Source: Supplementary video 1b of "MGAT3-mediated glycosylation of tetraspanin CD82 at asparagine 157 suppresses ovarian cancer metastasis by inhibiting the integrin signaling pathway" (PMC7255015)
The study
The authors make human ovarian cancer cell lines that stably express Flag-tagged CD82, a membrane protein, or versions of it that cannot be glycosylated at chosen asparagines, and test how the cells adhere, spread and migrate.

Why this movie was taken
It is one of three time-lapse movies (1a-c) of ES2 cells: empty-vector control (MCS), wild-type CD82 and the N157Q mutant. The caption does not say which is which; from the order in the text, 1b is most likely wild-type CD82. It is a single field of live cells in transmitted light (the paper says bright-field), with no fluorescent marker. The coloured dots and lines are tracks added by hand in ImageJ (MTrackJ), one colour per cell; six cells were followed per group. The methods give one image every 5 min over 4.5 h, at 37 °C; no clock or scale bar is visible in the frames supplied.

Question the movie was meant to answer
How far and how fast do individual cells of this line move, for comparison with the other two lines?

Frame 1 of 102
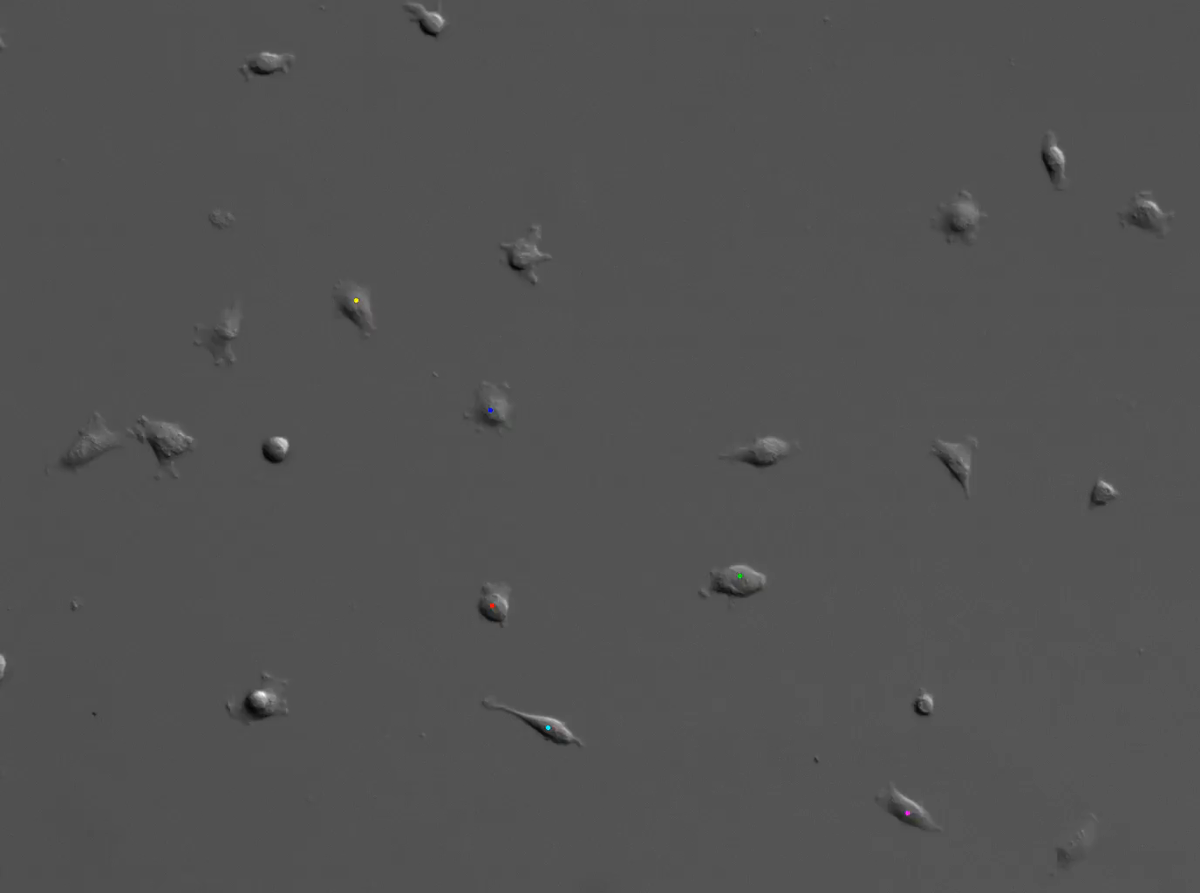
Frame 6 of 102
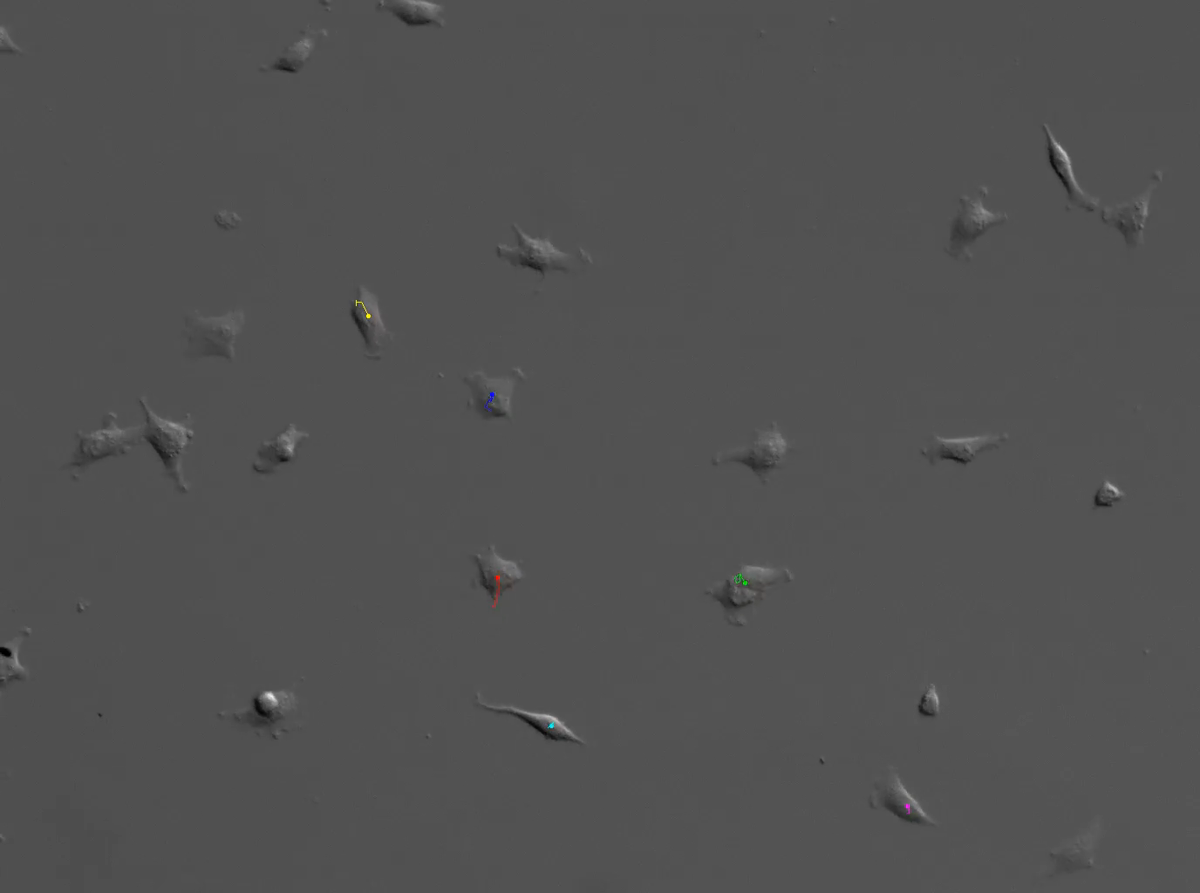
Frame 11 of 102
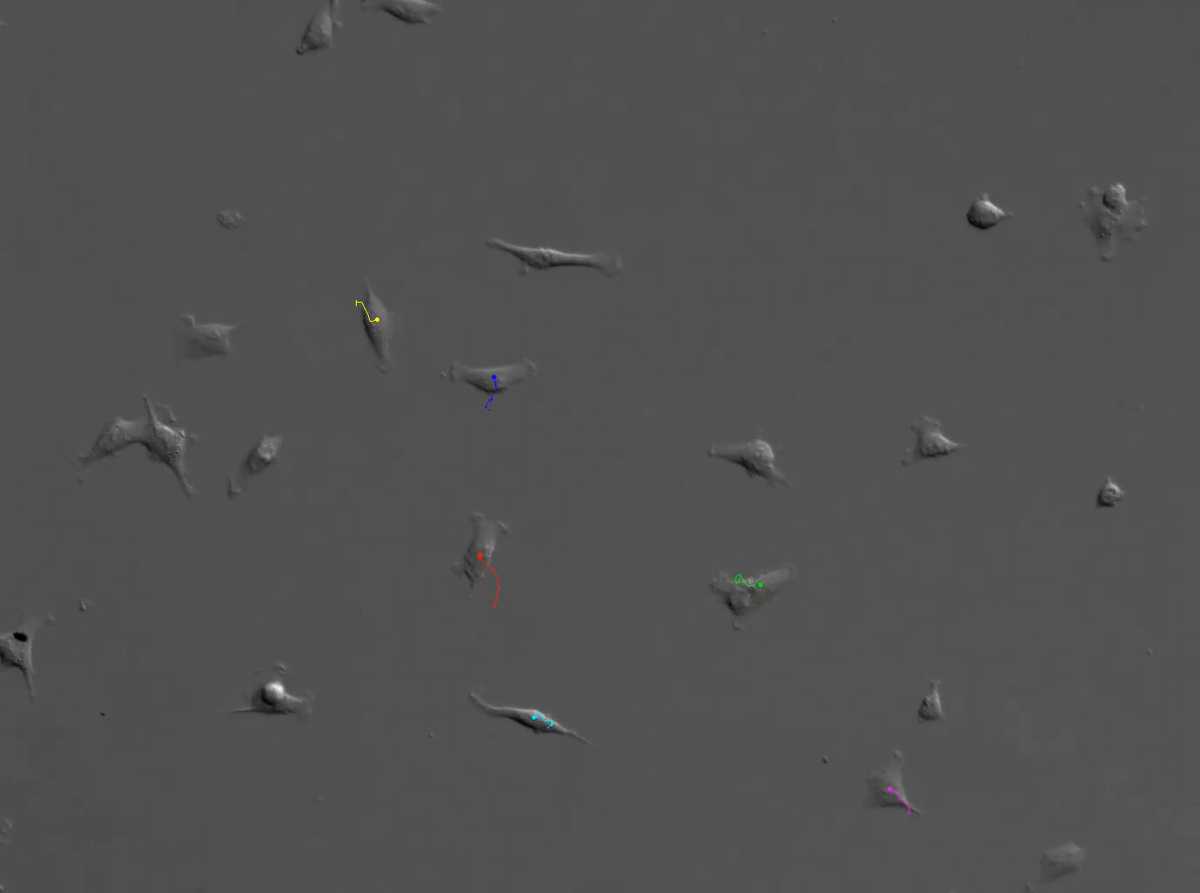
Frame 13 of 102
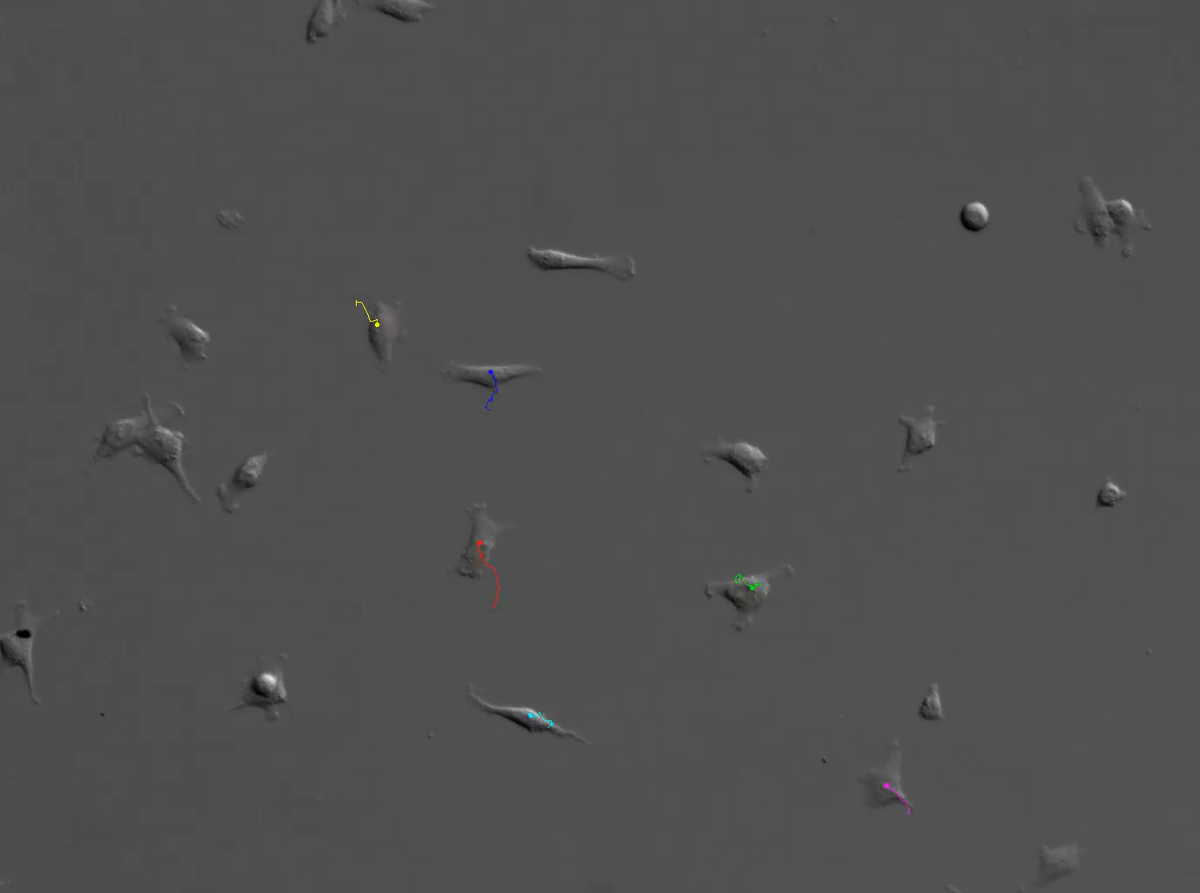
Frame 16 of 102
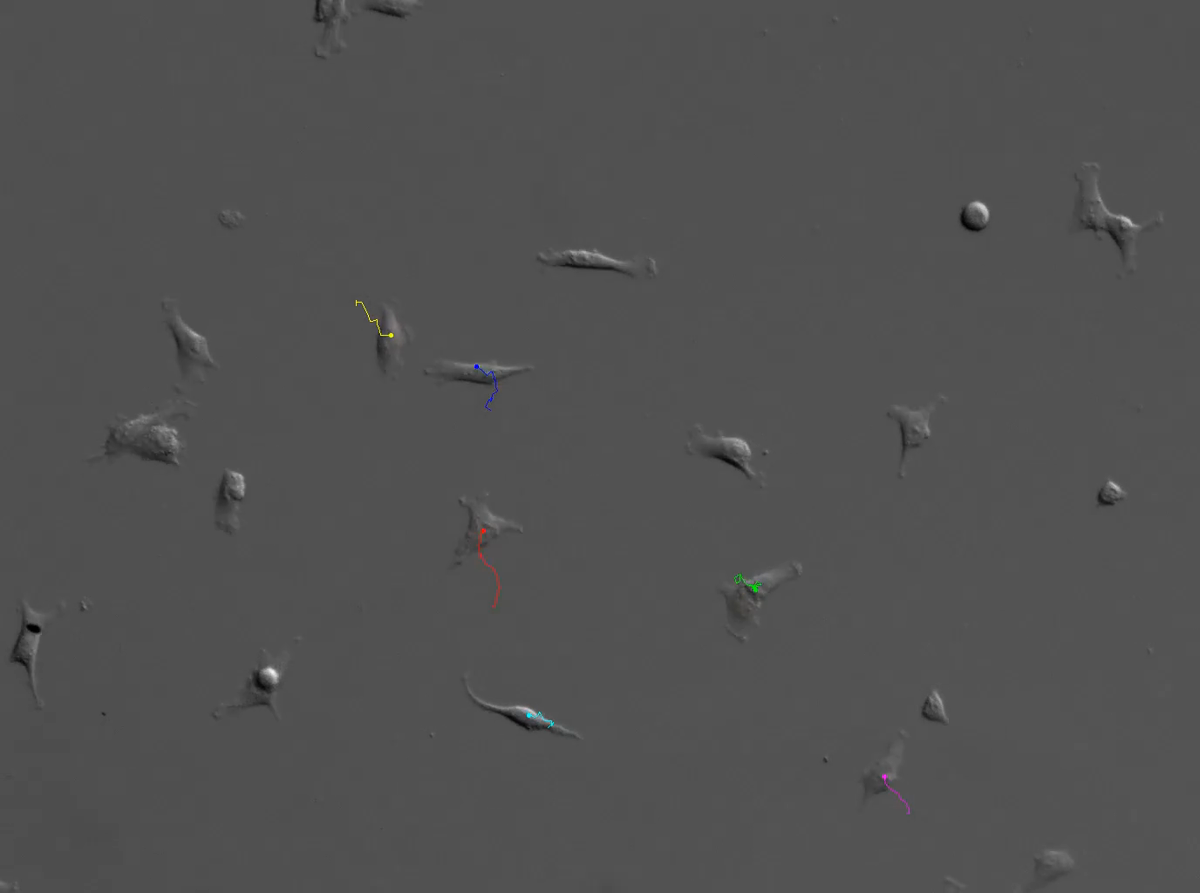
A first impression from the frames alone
Several untracked cells travel as far as or farther than the best tracked cells, so the six tracks may understate this line's motility. The top-centre cell can be followed almost continuously as it crosses to the upper-right group. By eye on the contact sheets, its net shift by frame 50 is clearly larger than that of the blue- or magenta-tracked cells, perhaps one and a half times or more. The former sphere, which starts unattached, spreads and then travels to the lower left, also farther than either. The four-cornered cell roughly matches them if it is the cell that crossed the far-left cluster. Two of the six tracked cells (cyan, green) barely move. The notes' estimate of about 1.4 cell lengths rests only on the tracked six, so the ranking of this line as slowest could partly reflect cell choice. The distances are visual estimates; the sampling concern is inference.

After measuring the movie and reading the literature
Six tracked cells may overstate CD82's slowing
In one field per cell line, some cells that were not tracked in the CD82 movie travel farther than any tracked one, and counting all 54 cells that could be followed in the three movies keeps the CD82 line slowest but shrinks its gap in net distance to about half of that among the hand-picked cells.

What the evidence cannot settle comes first. There is one field per line; my curation was not blind; and velocity, the quantity in Fig. 2D, was not remeasured for all cells. A check on short displacements did not reach significance (P=0.12).

The observation itself holds. The tracker reproduced the six hand-tracked distances within about 7 px after drift correction. Of 11 untracked cells followed through 50 frames of the CD82 movie, three clearly out-travelled the best tracked cell (194 px): the top-centre cell at 307, the former sphere at 264 and one of an upper-right pair at 213 or more. The four-cornered cell reached about 210 px, if, as the zooms suggest, it slid beneath its neighbour. The other seven were slower than the best tracked cell, some almost stationary.

The interpretation is only partly supported. The tracked six average 115 px against 139 px for the untracked 11; a random six is as low 30% of the time. The movie alone does not show that its six cells are unrepresentative.

The comparison movies add more. By net distance, tracked cells outran untracked ones in the control (239 v 135 px) and N157Q (246 v 161 px) fields. With all 54 usable cells, CD82 stays lowest (168, 130, 195 px), but its gap falls from 128 to 51 px; random picks produce the tracked gap in about 1.3% of draws. Restricting untracked cells to isolated ones leaves a gap of 78 px and P=0.063. By 10-frame displacement the gap falls from 21 to 12 px, and control tracked and untracked cells are nearly alike (44 v 40). The 1b v 1c difference survives in all cells (p=0.045 net, 0.006 at ten frames). Untracked cells are too few to call equal: the 95% interval for their gap is -59 to 75 px.

A real CD82 effect remains likely. Transwell and scratch assays agree, software-measured velocity in Fig. 4F shows it on fibronectin, and breast cells show it in larger samples.

The paper plots six tracks per line and I found no selection rule. Movie 1a carries a seventh track missing from Fig. 2C, with little effect on the mean. Observers choosing faster-than-average cells is known. This is a modest new instance, in which choice may have widened a contrast between lines. The cause of the choice is untested.

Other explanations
1. CD82 truly slows ES2 cells and six tracks show it roughly. FOR: all-cell mean lowest in 1b; transwell and scratch assays agree (Fig. 2A-B); software-measured velocity in Fig. 4F is about 0.0035 um/s for CD82 against 0.006 for control and N157Q on fibronectin (read by eye); control paths in movie 2a look longer than CD82 paths in 2b (by eye). AGAINST: untracked cells in 1a-c show no clear difference, with wide uncertainty. About 90% that some slowing is real; compatible with the best explanation.
2. Legitimate exclusion of touching, dividing or poorly attached cells. FOR: 1a is crowded with contacts and mitoses; the isolated-only test weakens the effect to P=0.063. AGAINST: isolated, undividing, fast cells in 1b were left out, and touching blue and yellow cells were tracked. About 45% as part of the cause.
3. Tracking error. FOR: ambiguous identities in 1a and in 1c pair 4/8; the 10-frame measure is weaker. AGAINST: 1b headline cells are continuous; the alternative pairing keeps the direction. About 25% that it makes most of the pattern.
4. Chance in small samples. Net-distance test 1.3-6.3% depending on cells kept; 10-frame test 12%. About 25%.

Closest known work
Nearest: PMC2858025 (opened). Ten people blind to treatment each chose 20 'representative' Panc-1 cells per movie; subsets tended to overestimate population speed and varied widely. SAME: hand-picked cells faster than the population, as in 1a and 1c by net distance. DIFFERS: designed methods test, no CD82. Left as new: only this dataset's case, where the mismatch runs in opposite directions between genotypes and so may widen a genotype contrast.
PMC8234748 (opened): CD82 lowers speed of HB2 breast cells (0.35 to 0.16 um/min, n=68 and 40, 10 experiments, MTrackJ). SAME: CD82 slowing in tracked single cells. DIFFERS: larger sample, no tracked/untracked comparison. It supports a real CD82 effect.
PMC3522597 (abstract only): CD82 impairs protrusion and retraction. Background.

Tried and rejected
Overlay dots by hue returned no output; rendered overlays were read instead. Automatic labels merge in crowded 1a, so zooms and manual end points were used. A blob linker on 2a/2b kept only 11 and 22 tracks and ranked CD82 above control (8-frame mean 14.3 v 8.8 px), contrary to the visible overlays; its link limit loses fast cells, so it is not used. My earlier statements that untracked cells 'do not differ' and that the gap falls to 'less than half' on every measure were too strong: net distance gives 40-61% of the tracked gap depending on cells kept, 10-frame displacement 57%.

